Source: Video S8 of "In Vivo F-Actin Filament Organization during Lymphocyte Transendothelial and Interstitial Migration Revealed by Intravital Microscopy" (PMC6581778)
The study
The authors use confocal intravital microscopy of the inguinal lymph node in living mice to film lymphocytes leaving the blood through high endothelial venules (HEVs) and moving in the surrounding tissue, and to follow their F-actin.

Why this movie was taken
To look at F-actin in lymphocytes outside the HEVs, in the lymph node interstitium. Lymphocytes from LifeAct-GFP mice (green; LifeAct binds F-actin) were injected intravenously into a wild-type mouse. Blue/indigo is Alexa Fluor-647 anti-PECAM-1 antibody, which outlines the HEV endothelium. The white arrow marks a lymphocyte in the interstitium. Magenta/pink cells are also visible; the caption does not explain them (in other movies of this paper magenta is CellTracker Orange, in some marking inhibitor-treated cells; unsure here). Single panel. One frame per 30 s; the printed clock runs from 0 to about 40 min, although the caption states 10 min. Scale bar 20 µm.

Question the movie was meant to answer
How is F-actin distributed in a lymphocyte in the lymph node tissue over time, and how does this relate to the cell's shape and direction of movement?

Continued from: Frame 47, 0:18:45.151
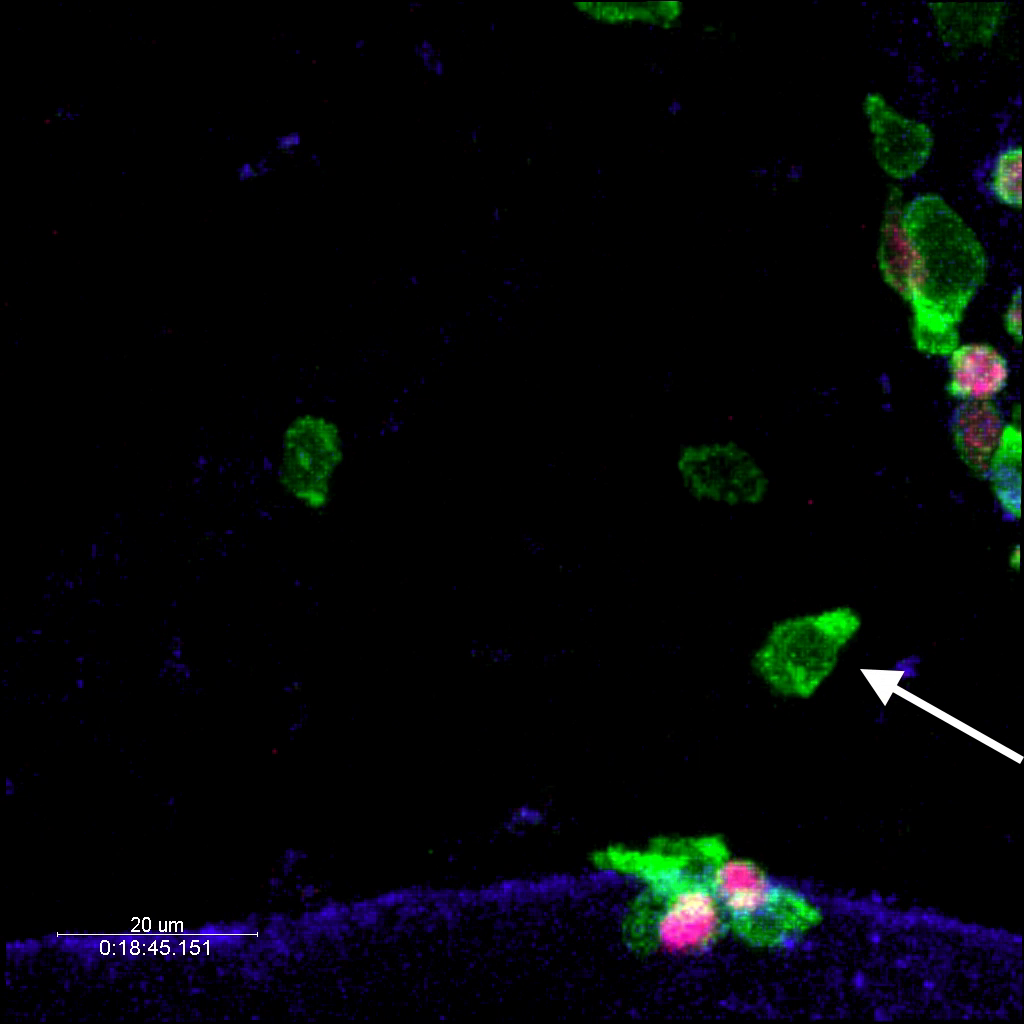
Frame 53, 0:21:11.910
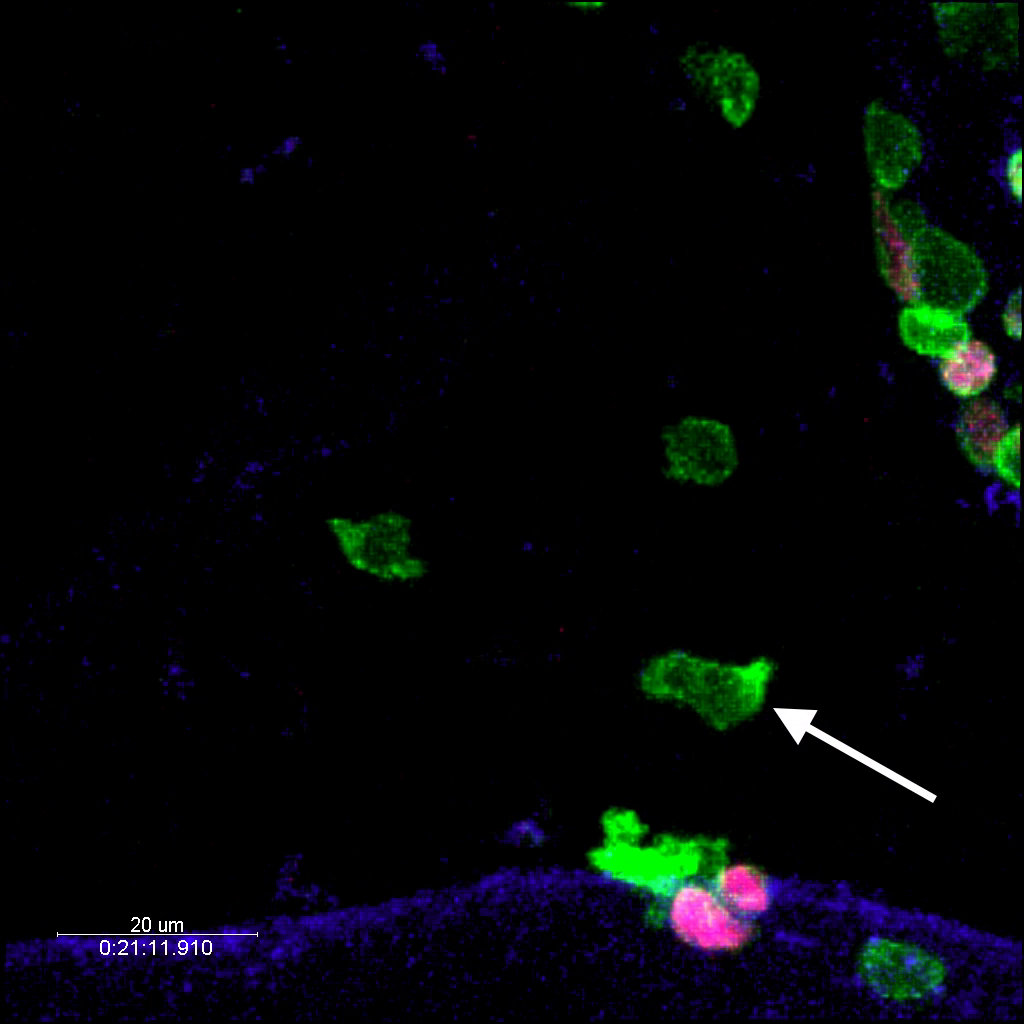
The arrowed lymphocyte turns from approaching the venule to crawling roughly parallel to its wall, slowing to about 4 µm/min. By 19:34 LifeAct concentrates along its broad front, brightest at one corner, while the tail widens and dims. That corner becomes a small, LifeAct-rich point by 20:22, then a rounded lobe. By 21:11 the cell spans about 13 µm, and F-actin is again intense at the rear edge. Front protrusion, probably actin-driven, thus sets the new heading before the rear reorganises, as in earlier turns.

At the PECAM-1 wall, the tissue-side LifeAct body enlarges from about 35 to 53 µm², brightens and extends a lobe about 6 µm past the wall, which supports diapedesis. The LifeAct body on the vessel side seems to shrink, but a second-label cell moves over that spot and could simply hide it, so the loss is weak evidence that material passed through the wall. The two second-label cells stay at the wall. A neighbouring LifeAct cell instead leaves the cluster, moving about 13 µm along the vessel side, so attachment there does not commit every cell to crossing.

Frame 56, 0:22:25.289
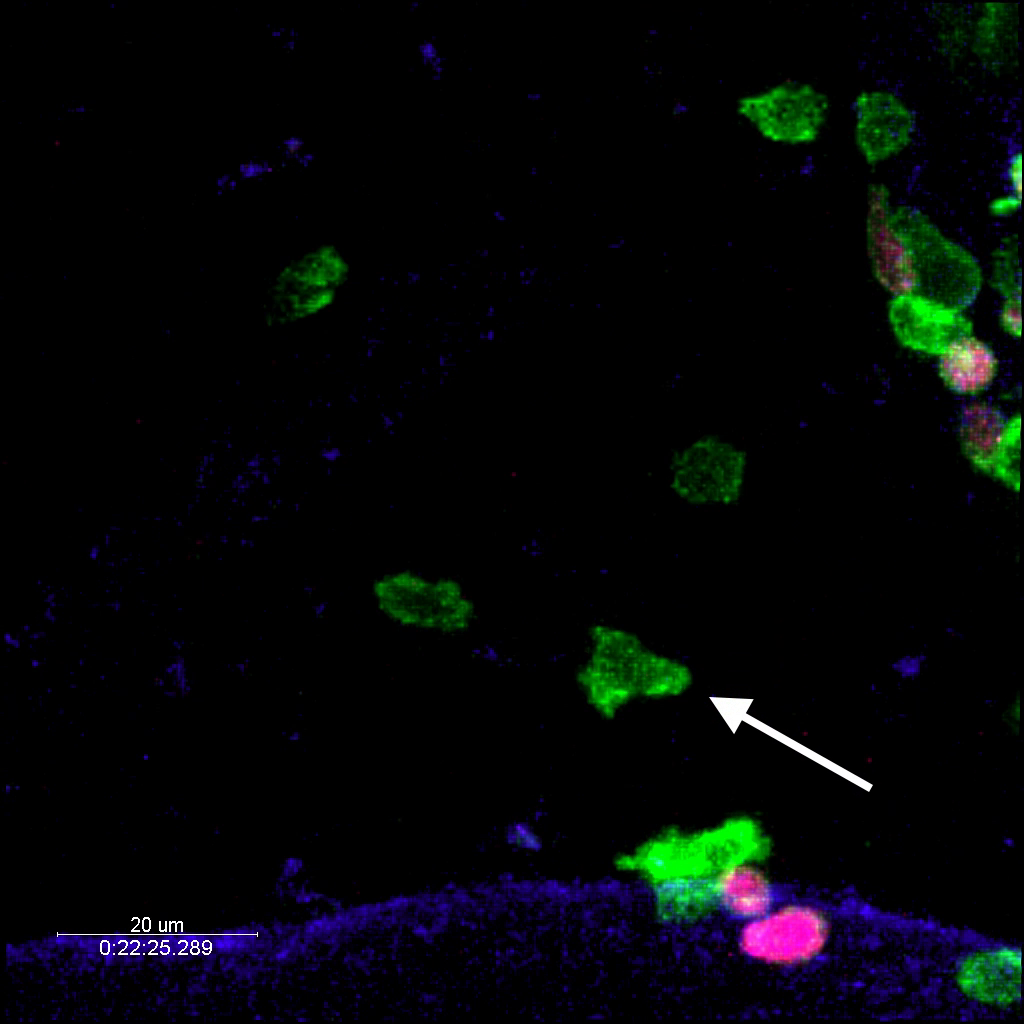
The arrowed lymphocyte keeps crawling parallel to the venule wall, covering about 8 µm (6-7 µm/min, approximate because an image repeats). It moves from rear retraction to front spreading: by 22:00 its intense rear LifeAct patch has faded and the rear is a smooth taper, while F-actin brightens at the leading edge. By 22:25 the front has fanned into two corners about 9 µm apart and the cell is a wedge. The loss of rear F-actin after the body advances suggests contraction comes in pulses. The two corners may again be competing directions.

At the PECAM-1 wall, a second-label cell slides about 8 µm along the vessel side and uncovers a dim LifeAct body still overlapping the endothelium, which could be a crossing cell's trailing part or a separate cell. The bright tissue-side body withdraws one lobe and extends another farther along the wall, so it is actively protruding but has not left the wall.

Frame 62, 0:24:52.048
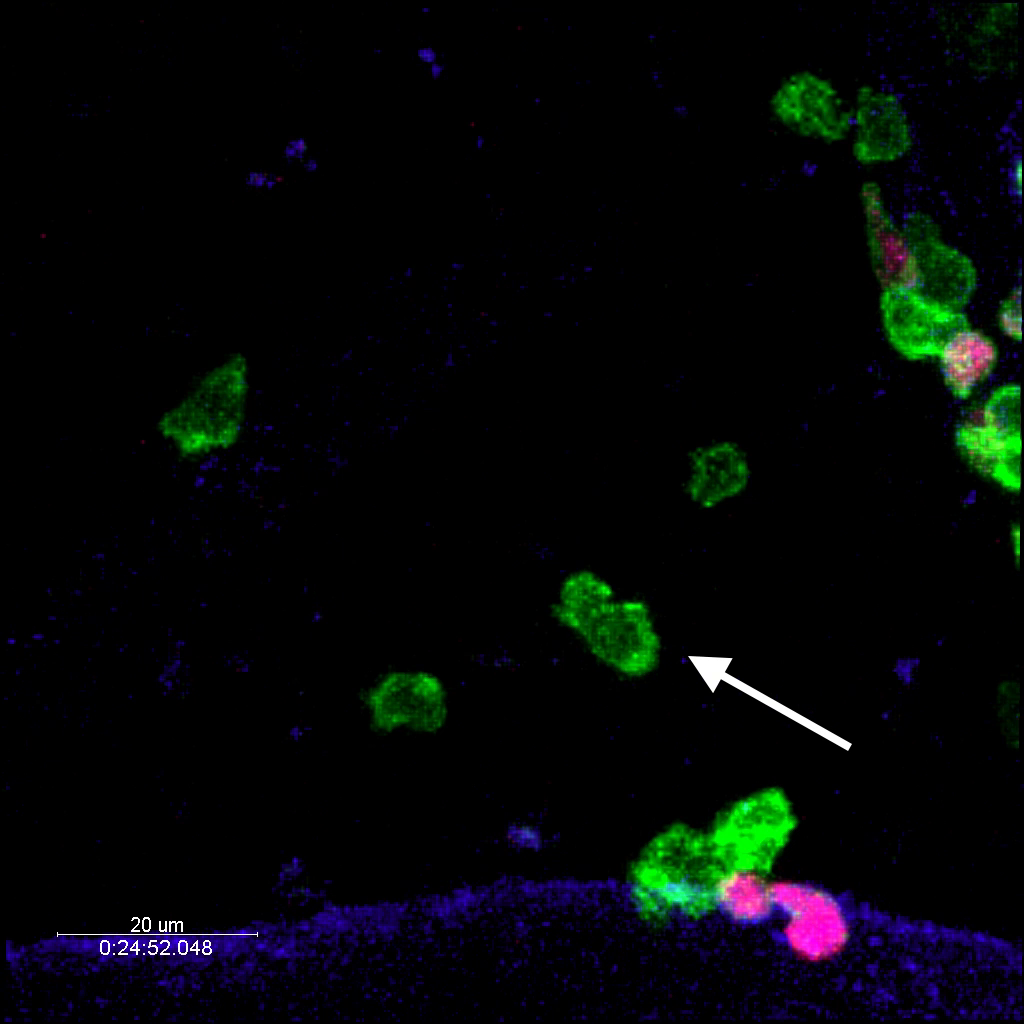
The arrowed lymphocyte breaks off its run along the venule and turns away from the wall, slowing to about 2 µm/min (approximate, as images repeat). By 23:14 it has pulled in its narrow tail and become a crescent, with a LifeAct-rich lobe at the end facing away from the venule; the opposite corner becomes the LifeAct-rich rear. By 24:03 the front is notched, and by 24:52 the lobe on the outer side of the turn has grown while its rival has shortened to a LifeAct-edged shoulder beside the notch. A waist now separates this lobe from the larger, dim-centred body, so the nucleus probably still lags behind. Two other interstitial lymphocytes advance about 10 and 16 µm meanwhile, so the slowing is specific to this cell.

At the PECAM-1 wall, the bright mass resolves into two lobes, probably two touching lymphocytes: one reaches about 8-9 µm into the tissue, while the other overlaps the endothelium, perhaps mid-crossing. On the vessel side, the larger second-label cell develops a narrow arm along the wall, either a protrusion or a tethered tail.

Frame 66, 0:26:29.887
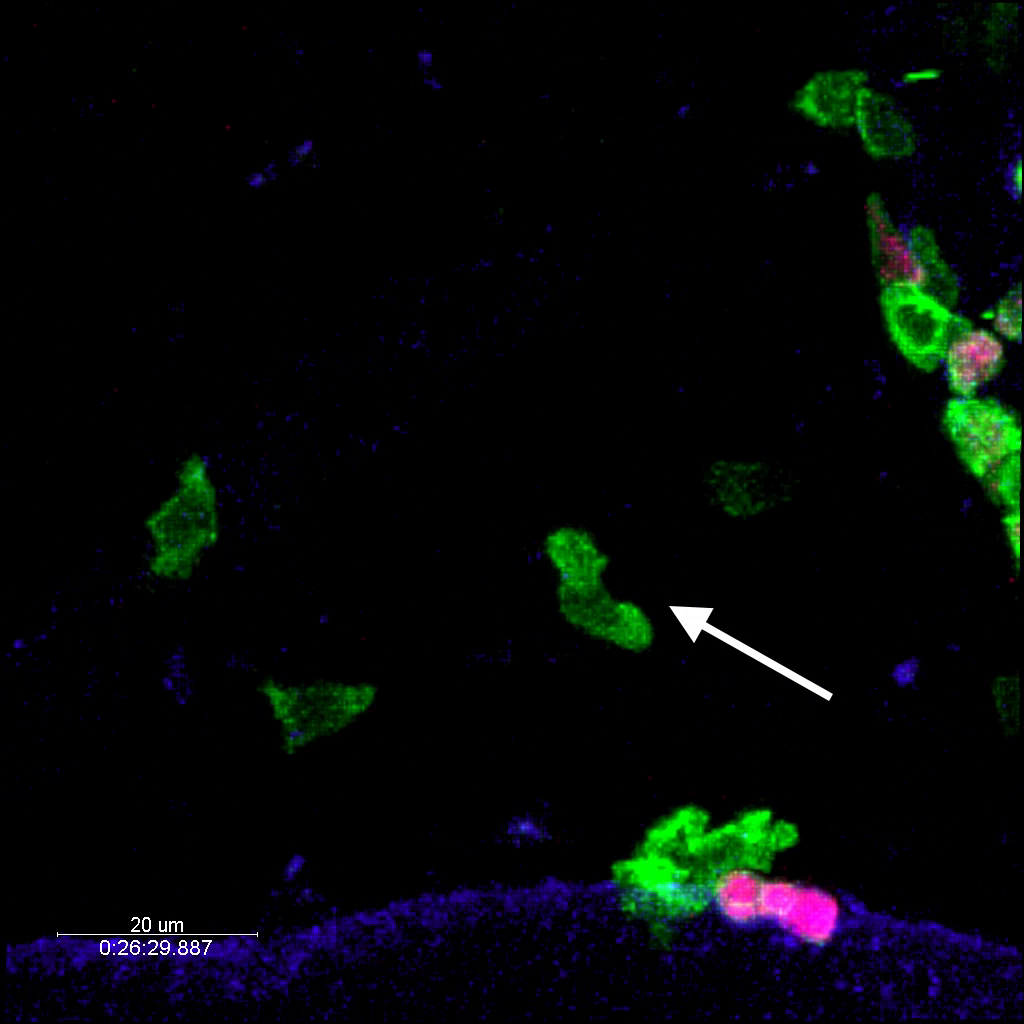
The arrowed lymphocyte is still caught between two fronts, then commits to one by stretching around its lagging rear. By 25:40 the shortened rival has regrown as a second lobe, making the cell V-shaped, with LifeAct along the joined rear edge. By 26:29 that lobe is gone and the other leads away from the venule. The cell is now about 15 µm long and bent, with F-actin at the front lobe and rear knob and a dim, probably nuclear, middle. Its centre moves only about 4 µm (2-3 µm/min), whereas two neighbours move 9-11 µm. Probably protrusion pulls it out before contraction frees the rear.

At the PECAM-1 wall, LifeAct signal spreads on the vessel side by 25:40, then mostly withdraws as two finger-like lobes project into the tissue. This fits a trailing body being drawn through, but overlapping cells still prevent proof. The larger second-label cell's narrow arm swells into a rounded lobe, favouring a protrusion over a tethered tail.

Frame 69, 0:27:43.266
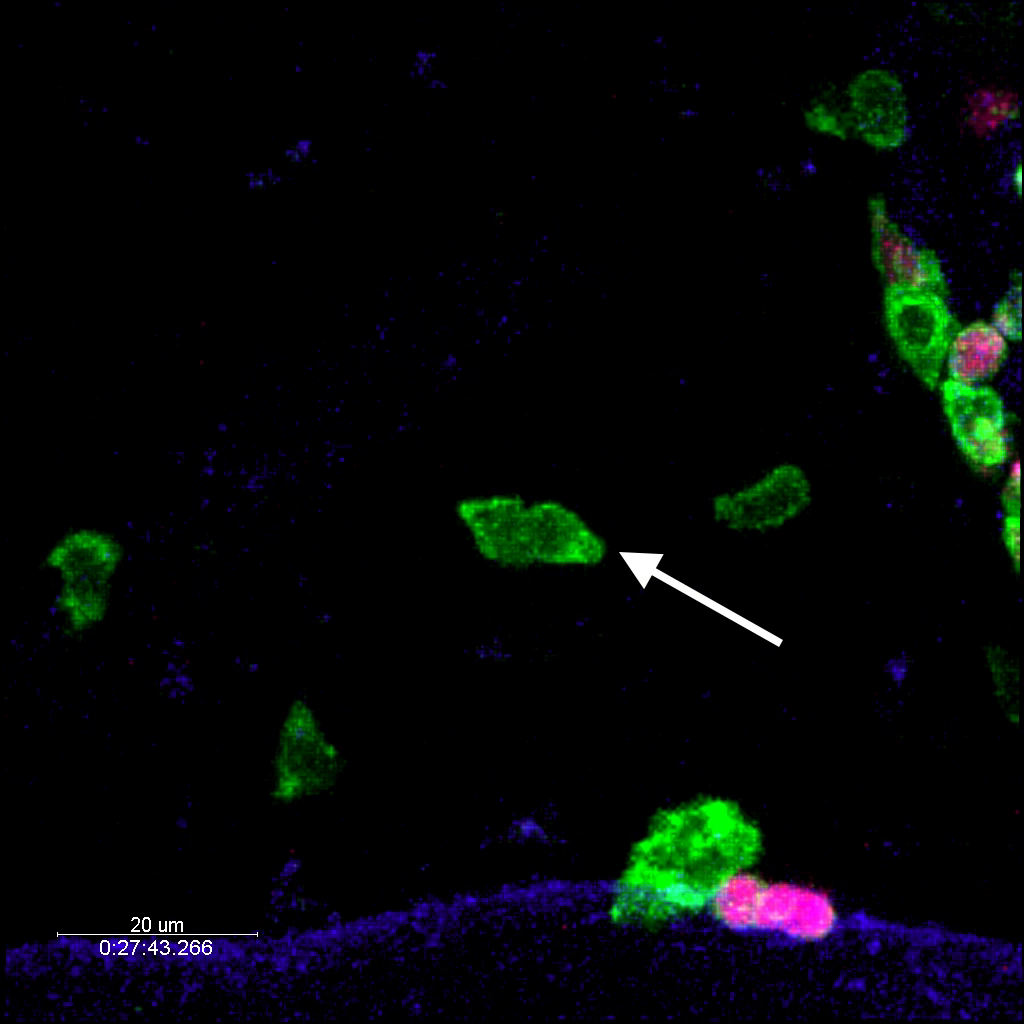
The arrowed lymphocyte turns again, from heading away from the venule to running parallel to its wall. It recovers speed, moving about 9 µm (7 µm/min). By 26:54 its single leading lobe has broadened into two corners while the rear has gathered into a small, intense LifeAct knob, fitting the contraction I expected to free the lagging body. By 27:43 the corner pointing along the wall leads, the other has merged into the body, and the cell is about 14 µm long with LifeAct at the front edge and rear. The previous lobe therefore did not fix its heading; the cell again selects one side of a split front.

At the PECAM-1 wall, the finger-like lobes are drawn into one rounded LifeAct mass reaching about 9 µm into the tissue. A dim zone just outside the wall could be a nucleus already across, or a boundary between two cells. A LifeAct-positive part still overlaps the endothelium, so exit is incomplete or involves two cells. The larger second-label cell draws its lobe closer to its body but stays at the wall.

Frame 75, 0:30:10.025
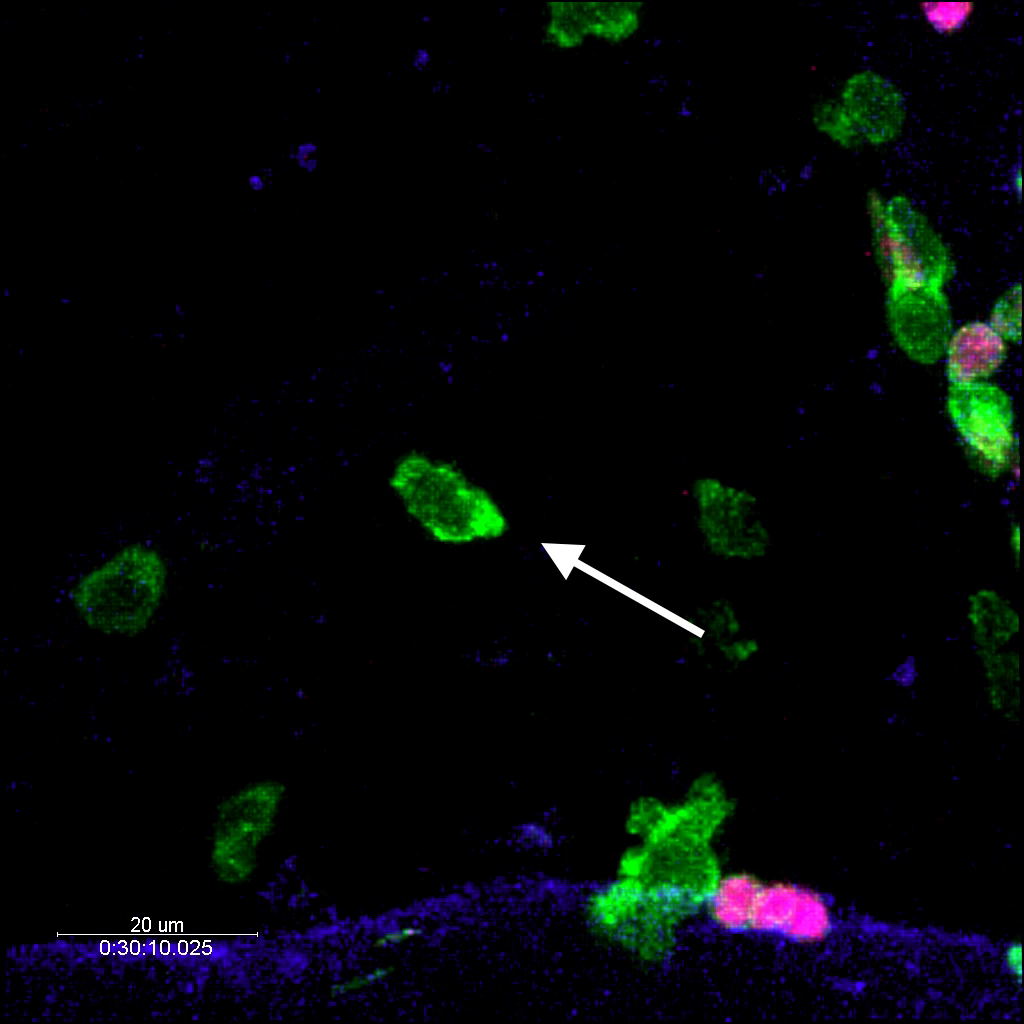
The arrowed lymphocyte keeps its heading along the venule wall, now angling slightly away from it. It covers about 9 µm at 3-4 µm/min (approximate, as images repeat), so its recovered speed does not last. By 28:32 the rear has blunted as the body draws up. By 29:21 a waist separates a dim-centred front lobe from the trailing body, suggesting that the cell, perhaps with its nucleus, is squeezing through a gap. By 30:10 the waist is gone and LifeAct is concentrated in an intense rear cap, fitting contraction that follows the squeeze.

At the PECAM-1 wall, the tissue-side mass sends a LifeAct-rich arm about 11 µm outward. A rounded, rimmed body becomes distinct at its base, strengthening the two-cell reading. LifeAct signal also spreads about 4 µm farther on the vessel side, so this is not a simple one-way exit. Thin LifeAct streaks inside the vessel are probably blood-borne cells passing during the scan. Near the second vessel, a second-label cell moves about 10 µm, so this population is not uniformly immobile.

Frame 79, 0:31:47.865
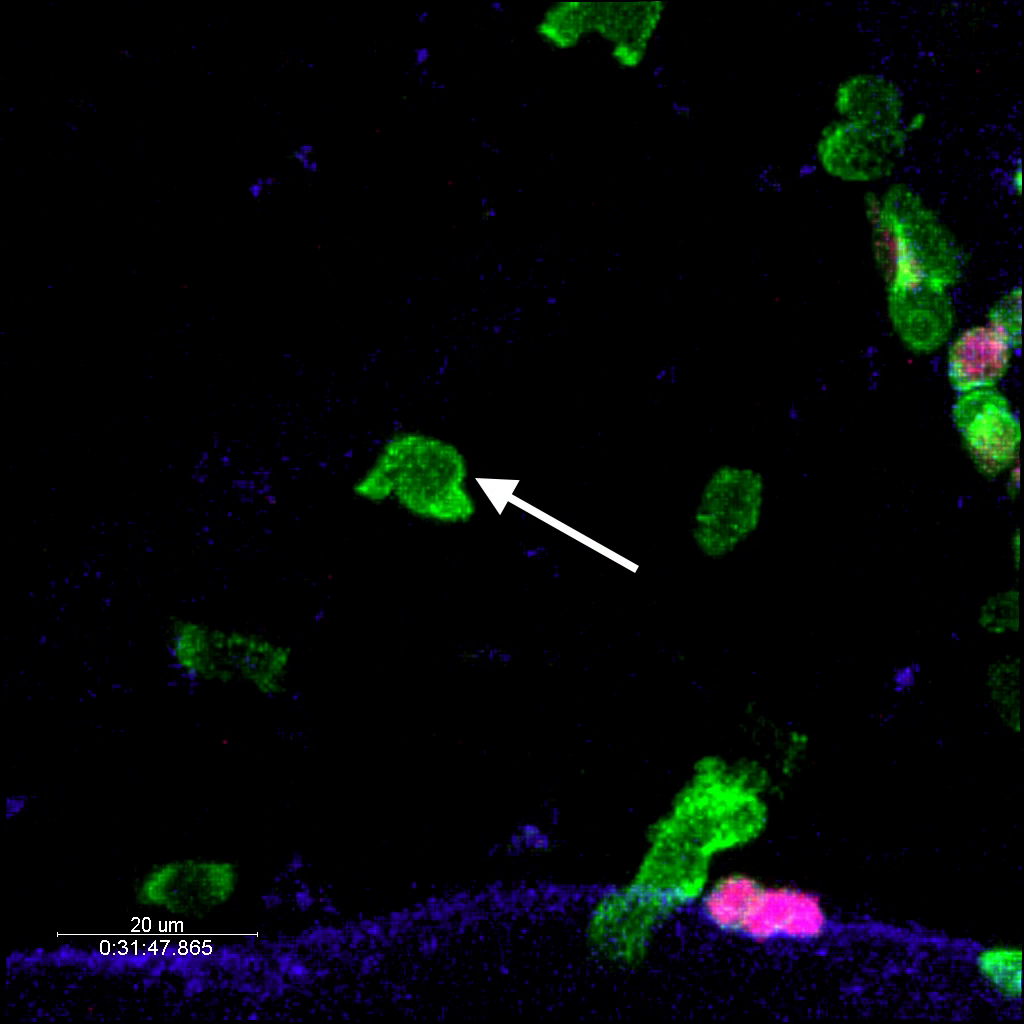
The arrowed lymphocyte slows again to about 2 µm/min (approximate, as images repeat) while it reshapes its front. By 30:58 the front has fanned into LifeAct-rich corners, with a narrow F-actin-rich rear still behind. By 31:47 the corner nearer the venule has become a small point directed along the wall, the other has merged into a rounded body, and the rear patch has broadened and softened. So an intense rear cap does not by itself predict rapid advance: contraction may produce little progress while the front is choosing a direction. Two other interstitial lymphocytes move about 8 and 12 µm, so again the slowing belongs to this cell.

At the PECAM-1 wall, the LifeAct mass draws in its side lobes and straightens into a column about 23 µm long, from the vessel side to about 13 µm into the tissue. That length favours two cells in line, perhaps sharing one exit site, over one very stretched cell. The tissue-side head is F-actin-rich, but a dimmer part still overlaps the vessel, so release is not complete.

